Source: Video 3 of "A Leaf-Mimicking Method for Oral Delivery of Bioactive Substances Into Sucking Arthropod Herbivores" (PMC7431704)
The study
The authors describe a feeding device for small sucking arthropods. A fine nylon mesh on a flat plastic surface holds a test liquid in its pores, and stretched Parafilm covers it; animals placed on top can pierce the film to reach the liquid. They test it with tracer dye, pesticides, dsRNA and fluorescent particles.

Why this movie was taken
It belongs to the pesticide tests. Adult female two-spotted spider mites (Tetranychus urticae, n = 50) are on a device filled with 18 ppm abamectin (an acaricide), the highest concentration tested, in 1% (w/v) Brilliant Blue FCF. The blue dye shows the liquid in the mesh and serves as a tracer for liquid taken into the digestive tract. Single colour view of the arena; no untreated control is shown. The grid is the nylon mesh (100 µm openings in the pesticide assays). Feeding arena 4 × 3 mm; no scale bar or clock is visible in the frames supplied. The movie covers 2.5 h at 128× speed.

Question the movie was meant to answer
How do the mites' position, movement and body appearance change, if at all, over 2.5 h on this device, and when?

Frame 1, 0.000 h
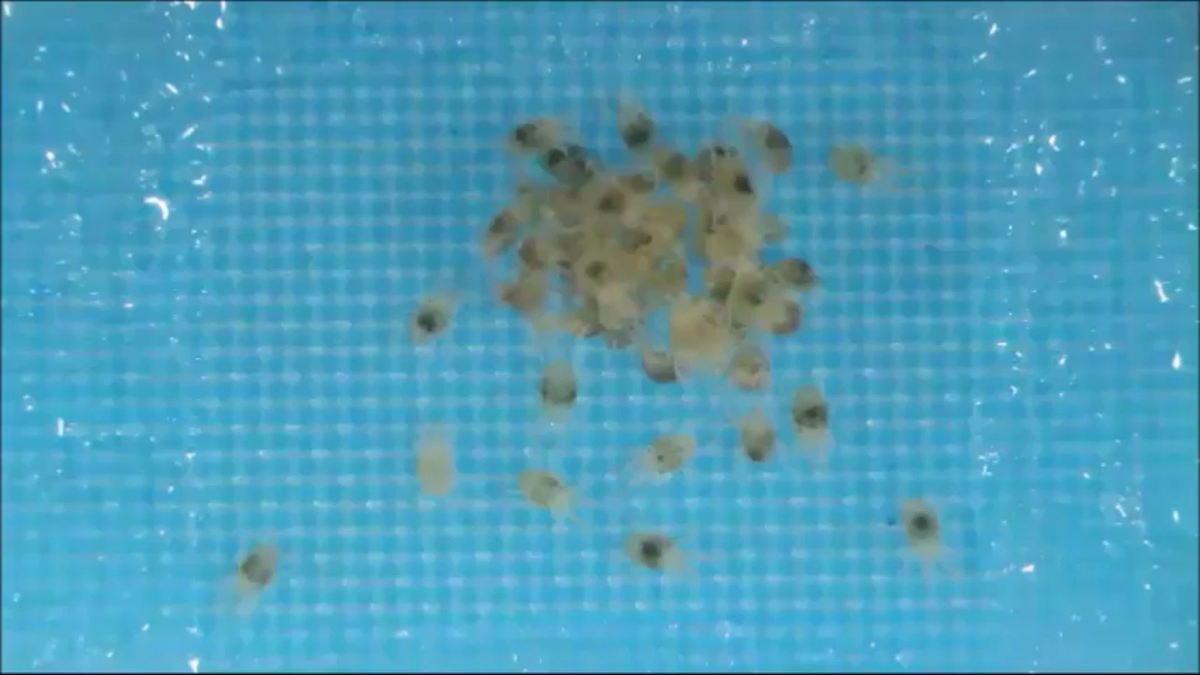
Adult female spider mites are starting on an artificial leaf, where dyed abamectin solution fills the mesh pores beneath stretched Parafilm. On a real leaf, a female pushes her paired stylets into the mesophyll, sucks out cell contents with a muscular pharyngeal pump and passes them to the midgut, where digestive cells take up and break down the food. Here the same piercing would draw acaricide and Brilliant Blue together into the gut. From other work, abamectin opens glutamate-gated chloride channels (GluCls), silencing nerve and muscle until the animal is paralysed; it can also enter by contact, although the film should limit that route. The experiment therefore asks whether, and how soon, normal walking and feeding give way to immobility, and whether the gut gains tracer.

At the start, most females are crowded into an overlapping heap, with about a dozen scattered around it. The heap probably reflects how they were loaded rather than a choice of feeding site. Their bodies are pale and translucent, with dark patches that are probably gut contents from earlier leaf feeding. No body shows clear dye filling, though the coloured liquid behind them could hide a little. One frame cannot reveal who is walking or feeding.

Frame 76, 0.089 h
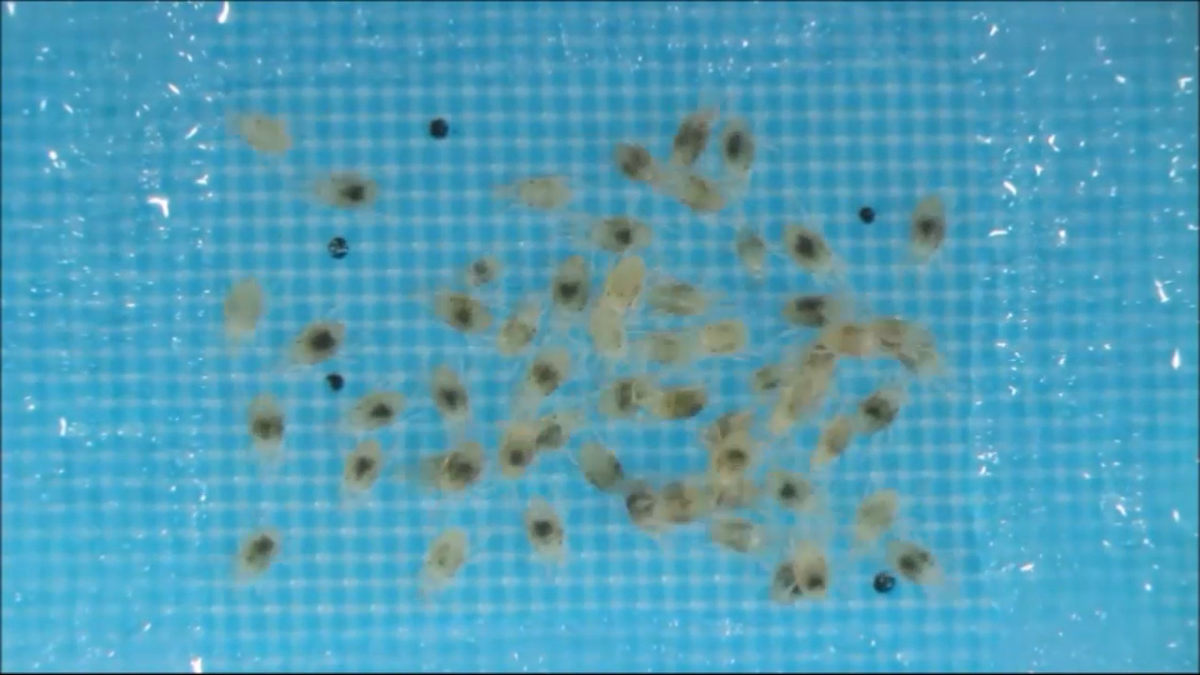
The females are walking actively, so the nerve and muscle circuits that move their legs still work, and abamectin has caused no visible group-wide paralysis in the first 5 minutes. The heap loosens slowly at first, then largely breaks up by about 0.045 h as mites spread across the mesh. They keep changing places and briefly bunch again near the centre, which supports the heap being a loading effect. This is probably exploration after handling; continued walking leaves little time for sustained feeding, though brief probes would not show. A small-bodied mite in the upper right hardly shifts from about 0.045 h, and a pale female above the centre settles at about 0.076 h, so not every mite is exploring.

Five dark, round pellets appear one after another between 0.024 and 0.076 h and stay where they were dropped. Two are first seen against the end of a female's body, which supports their being faeces: spider mites excrete free-floating midgut digestive cells packed together as pellets (PMC6142783). The material most likely comes from earlier leaf meals, although some tracer cannot be excluded. The mites' bodies remain pale with dark gut patches, without clear dye filling.

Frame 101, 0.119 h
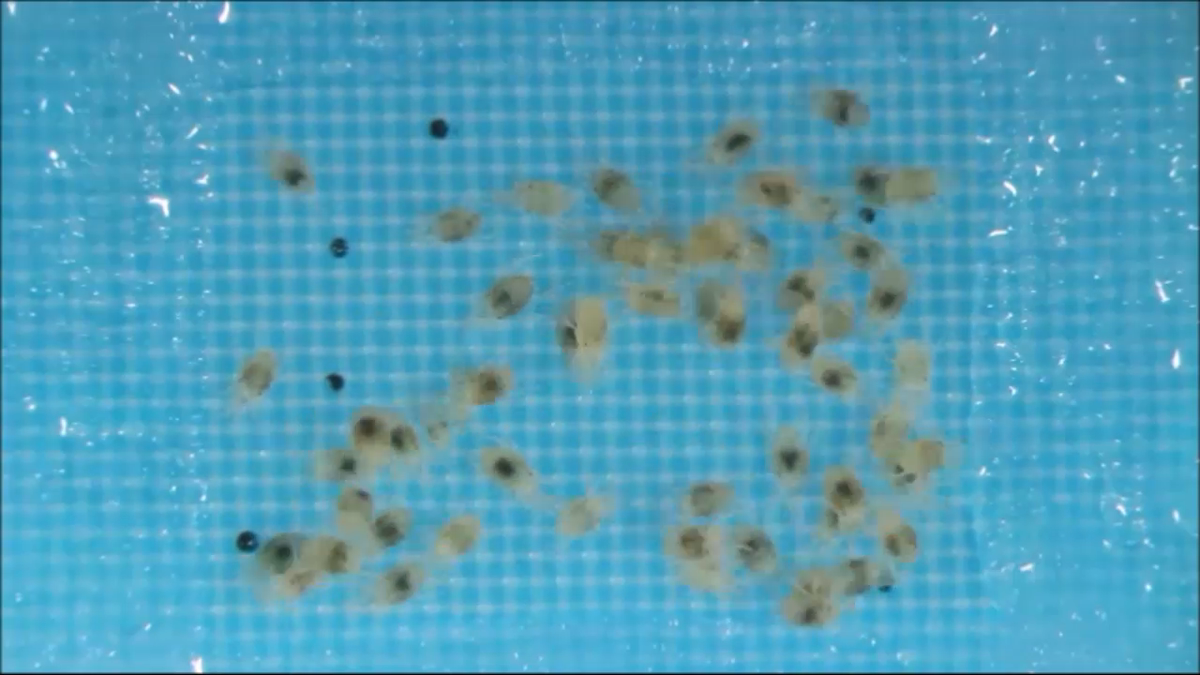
Walking still dominates at about 7 minutes, so abamectin has not yet caused a visible group-wide loss of movement. The females gather into dense, overlapping groups in the central and right-hand mesh around 0.099–0.105 h. These groups come apart by 0.114–0.119 h, leaving much of the centre open. Such short-lived bunching probably reflects crossing paths and contact in a crowded arena rather than attraction to a feeding spot.

A few females behave differently: one pale mite above the centre keeps nearly the same place throughout, and two others hold for about a minute before shifting. They may be resting or probing the film, since feeding requires a mite to stand still, but their stylets cannot be seen. The later movement of the two suggests pauses rather than paralysis.

A sixth dark pellet appears near the lower left margin by 0.109 h, so gut emptying continues. The females' bodies still show no clear tracer filling.

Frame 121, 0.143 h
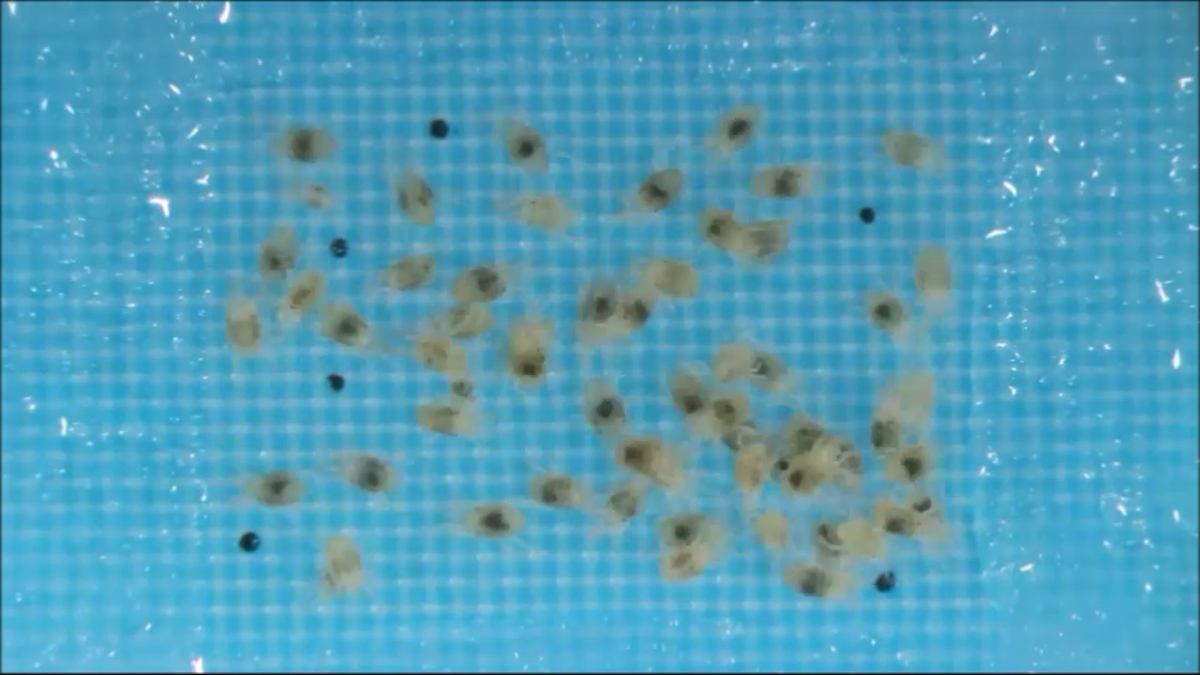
Most females are still walking at 8.6 minutes, so their neuromuscular system still works, but pauses are becoming easier to find. Mites bunch above and right of centre through 0.131 h. That group is nearly gone by 0.143 h, while another gathers in the lower right from 0.139 h. This shifting of crowds supports chance contact over a fixed feeding spot.

The pale mite above the centre still holds nearly the same place, now for about four minutes. A small-bodied mite left of centre stays put from 0.122 h, and several others, mostly in the upper left, hold for 30–60 seconds, some then leaving. Such short stops fit probing or rest better than a meal: on leaves, single feeding events last from several minutes to over half an hour (PMC4961969). The departures argue against paralysis; the pale mite's long stop could be a feed, but it cannot be judged without seeing it respond.

No additional pellet is clearly visible, so the early gut emptying has probably slowed. No body shows convincing tracer filling, so ingestion remains unproven.

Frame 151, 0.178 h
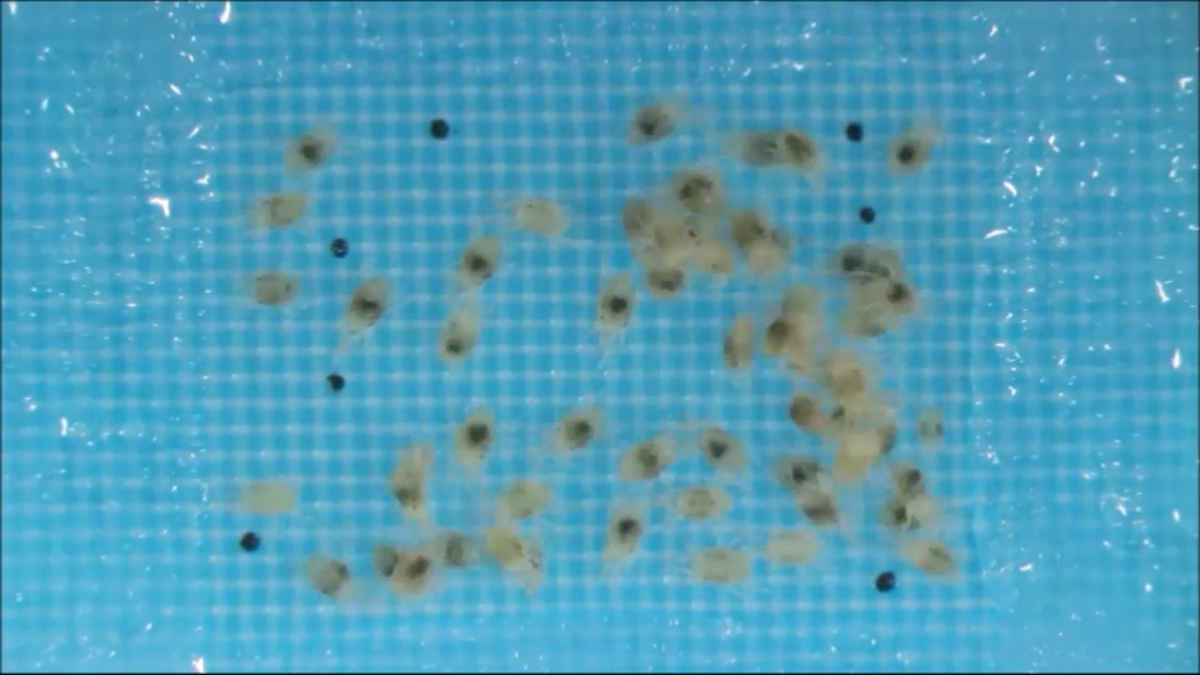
The females keep walking at nearly 11 minutes, so abamectin has still not produced a visible group-wide paralysis. The lower-right crowd spreads into a central band by 0.154 h, another group forms left of centre by 0.166 h and soon loosens, and mites then gather above and right of centre. The right half stays busier, but the continual turnover gives no sign of settled group feeding.

The small mite left of centre has left its spot by 0.154 h, so its stop was a pause. The pale mite above centre has now held its place for about six minutes, even as neighbours come close. Feeding, rest or individual impairment could all explain this. A dark-gutted female near the centre also holds from 0.160 h, long enough for a probe.

A seventh pellet appears near the upper right margin by 0.160 h, so gut emptying continues intermittently. Slightly bluish bodies appear only briefly; this is probably dyed liquid showing through translucent tissue, so ingestion remains unproven.

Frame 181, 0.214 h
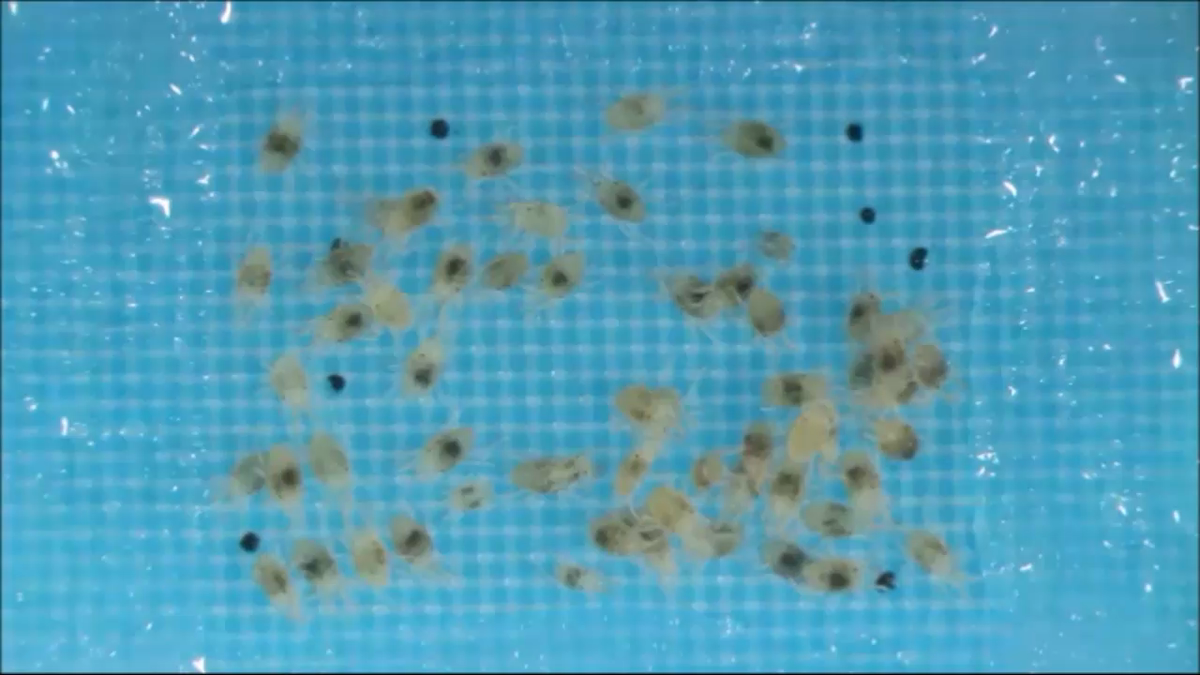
The females are still walking and exchanging places at nearly 13 minutes, so abamectin has not visibly stopped the group. The crowd above and right of centre first merges with mites along the right side, then disperses by 0.196 h. Another group forms below centre and spreads out, and more mites reach the upper left by 0.202–0.208 h. This weakens any idea of a lasting preference for the right half and fits exploration with frequent contact.

The dark-gutted female near the centre has left by 0.190 h, so her stop was a pause, perhaps a probe, not lasting paralysis. The pale mite above centre has kept its place for about eight minutes in total. That is within the length of single feeding events on leaves (PMC4961969), but rest or individual impairment remains possible, and its body stays pale.

An eighth pellet appears near the right margin between 0.196 and 0.202 h, so at least one gut is still emptying. No female shows convincing tracer filling, so the movie has not yet shown a swallowed dose.

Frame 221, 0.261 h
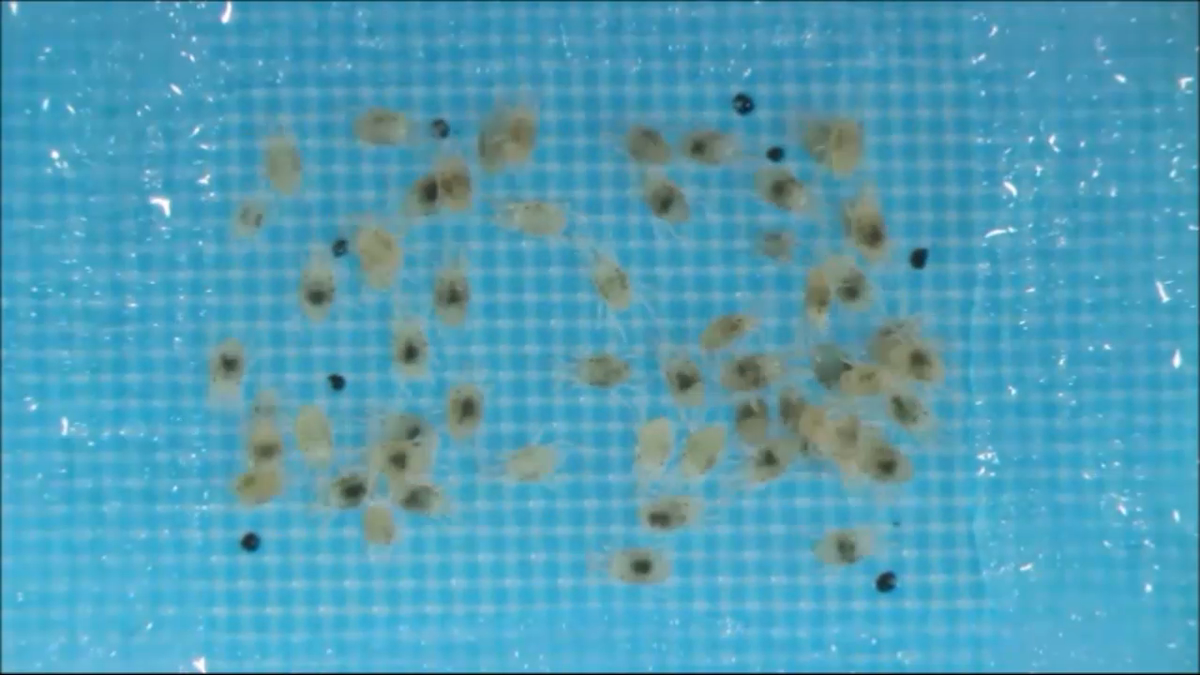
The females are still walking at nearly 16 minutes, with most positions changing, so abamectin has not visibly paralysed the group. The right side stays crowded from 0.238 h while its members shift. This partly restores the idea of a bias to that side, though contact or uneven conditions could explain it as well as feeding.

Gut emptying has picked up: two pellets appear near the upper margin by 0.222 h and a third by 0.253 h, making eleven. The slowing suggested earlier was therefore only a lull. The pellets probably still carry old leaf material.

The pale mite above centre has now held its place for about eleven minutes, and a small mite in the upper right keeps its spot throughout while others crowd over it. Feeding, rest, quiescence before a moult or impairment remain possible. One mite in the right-hand crowd looks blue-grey at 0.261 h, but liquid seen through its body could do this, so ingestion is unproven.

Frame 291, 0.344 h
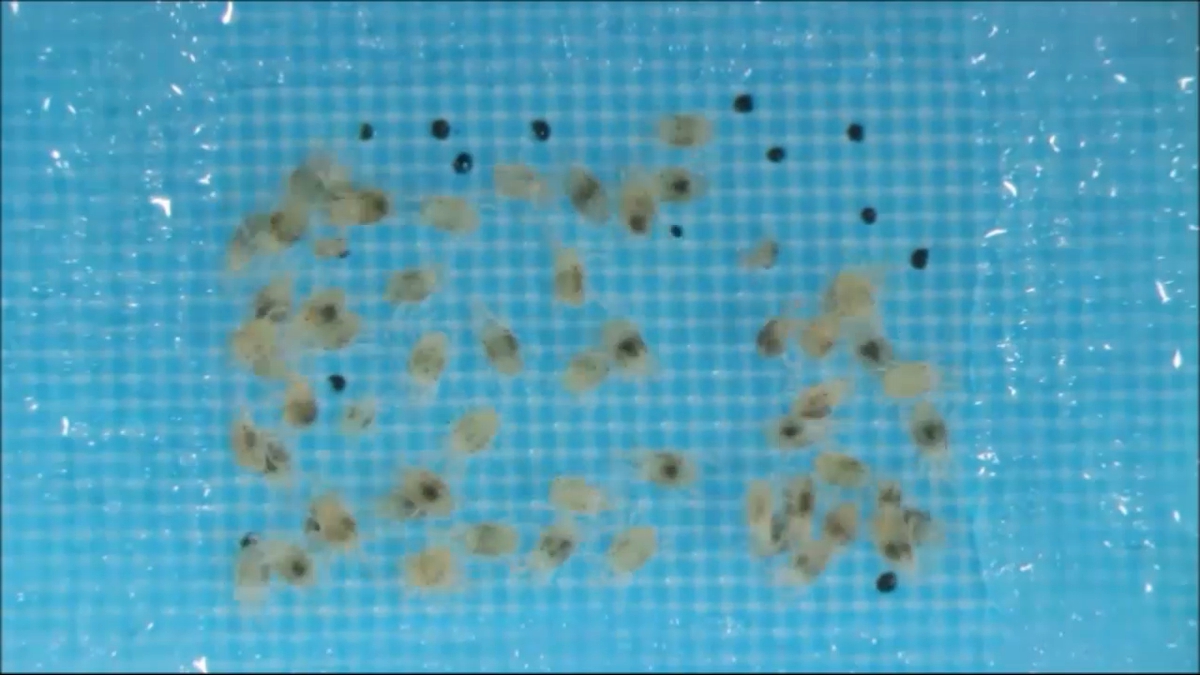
The females are still walking at nearly 21 minutes, so abamectin has not caused a visible group-wide paralysis. The right-hand crowd lasts through 0.317 h, then loosens by 0.330 h; by 0.344 h mites are widespread, with many along the left margin and a group at the lower right. This weakens a fixed right-side bias. Lining up at the margins may be edge-following, common in confined arthropods, rather than feeding.

The pale mite above centre leaves at about 0.30 h, after more than 13 minutes in one place, so its stop was reversible and not lasting paralysis. The stay matches the average feeding event on leaves, about 13 minutes (PMC4961969), but its body never fills with tracer, so rest is equally possible. The small upper-right mite stays throughout with only a slight shift; probing, rest, quiescence and impairment all remain possible.

Gut emptying continues: two pellets appear near the upper margin, at about 0.332 and 0.342 h, making thirteen stationary ones. Another small dark body keeps changing place, perhaps a loose pellet carried by mites. No body shows convincing tracer filling.

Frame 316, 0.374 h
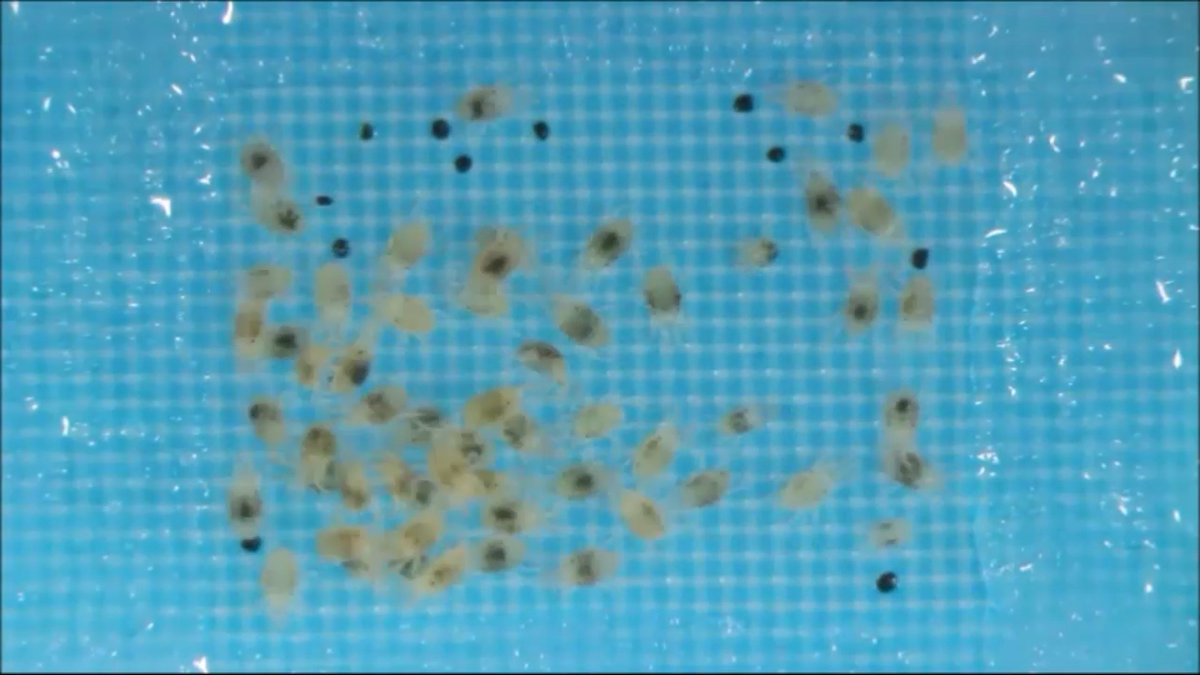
The females keep walking at about 22 minutes, so abamectin has still not produced a visible group-wide paralysis, although some now stop and start. Several mites in the middle of the arena hold their places between 0.359 and 0.365 h, and most of these have moved by 0.369 h. A pale female just below centre keeps her place from 0.359 to 0.374 h, and a dark-gutted neighbour shifts only slightly. Nearly a minute allows probing, but is short for a feed, which lasts several minutes or more on leaves (PMC4961969); rest would look the same.

Crowds at the lower right have gone by 0.369 h, while a dense lower-left group forms and then widens toward the centre. This further weakens a fixed right-side bias. The small upper-right mite still stays put, now for nearly ten minutes, with its cause unresolved.

No new fixed pellet is evident, so gut emptying may have paused. The loose dark body travels to the upper left and lingers, fitting a pellet pushed by mites. Bodies show no convincing tracer filling.

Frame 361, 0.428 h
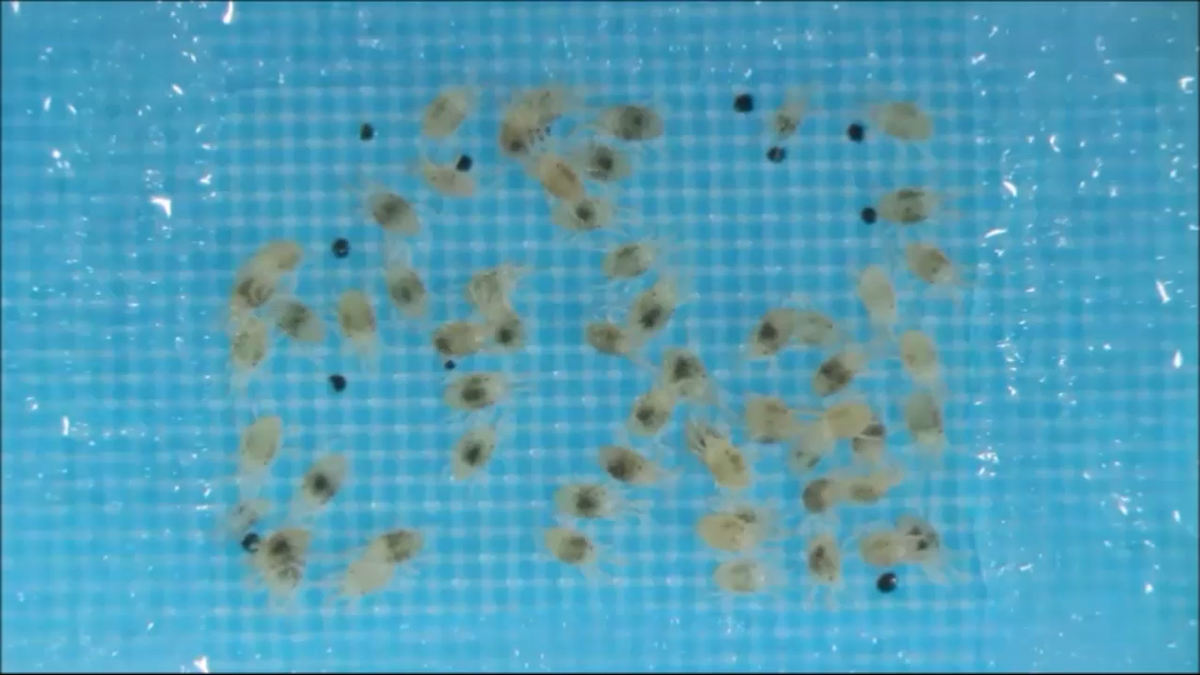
The females are still walking and exchanging places at nearly 26 minutes, so abamectin has not visibly paralysed the group. The lower-left crowd persists to 0.401 h, spreads across the centre by 0.410 h and is mostly gone by 0.428 h, when many mites occupy the lower right. Such turnover still looks more like exploration and contact than settled feeding.

The small upper-right mite has left its long-held spot by 0.392 h, so that stop was probably rest or probing rather than lasting paralysis. A small mite near the upper pellets, perhaps the same one, holds from 0.410 h. Another small mite right of centre keeps nearly the same place from 0.382 to 0.418 h, about two minutes, which would allow a probe but is brief for a feed.

No fixed pellet is added to the thirteen, so gut emptying has not visibly resumed; old pellets only disappear and return as mites cross them. The loose dark body moves down the left side, then toward the centre, probably pushed or carried by passing mites. No female shows convincing tracer filling, so ingestion remains unproven.

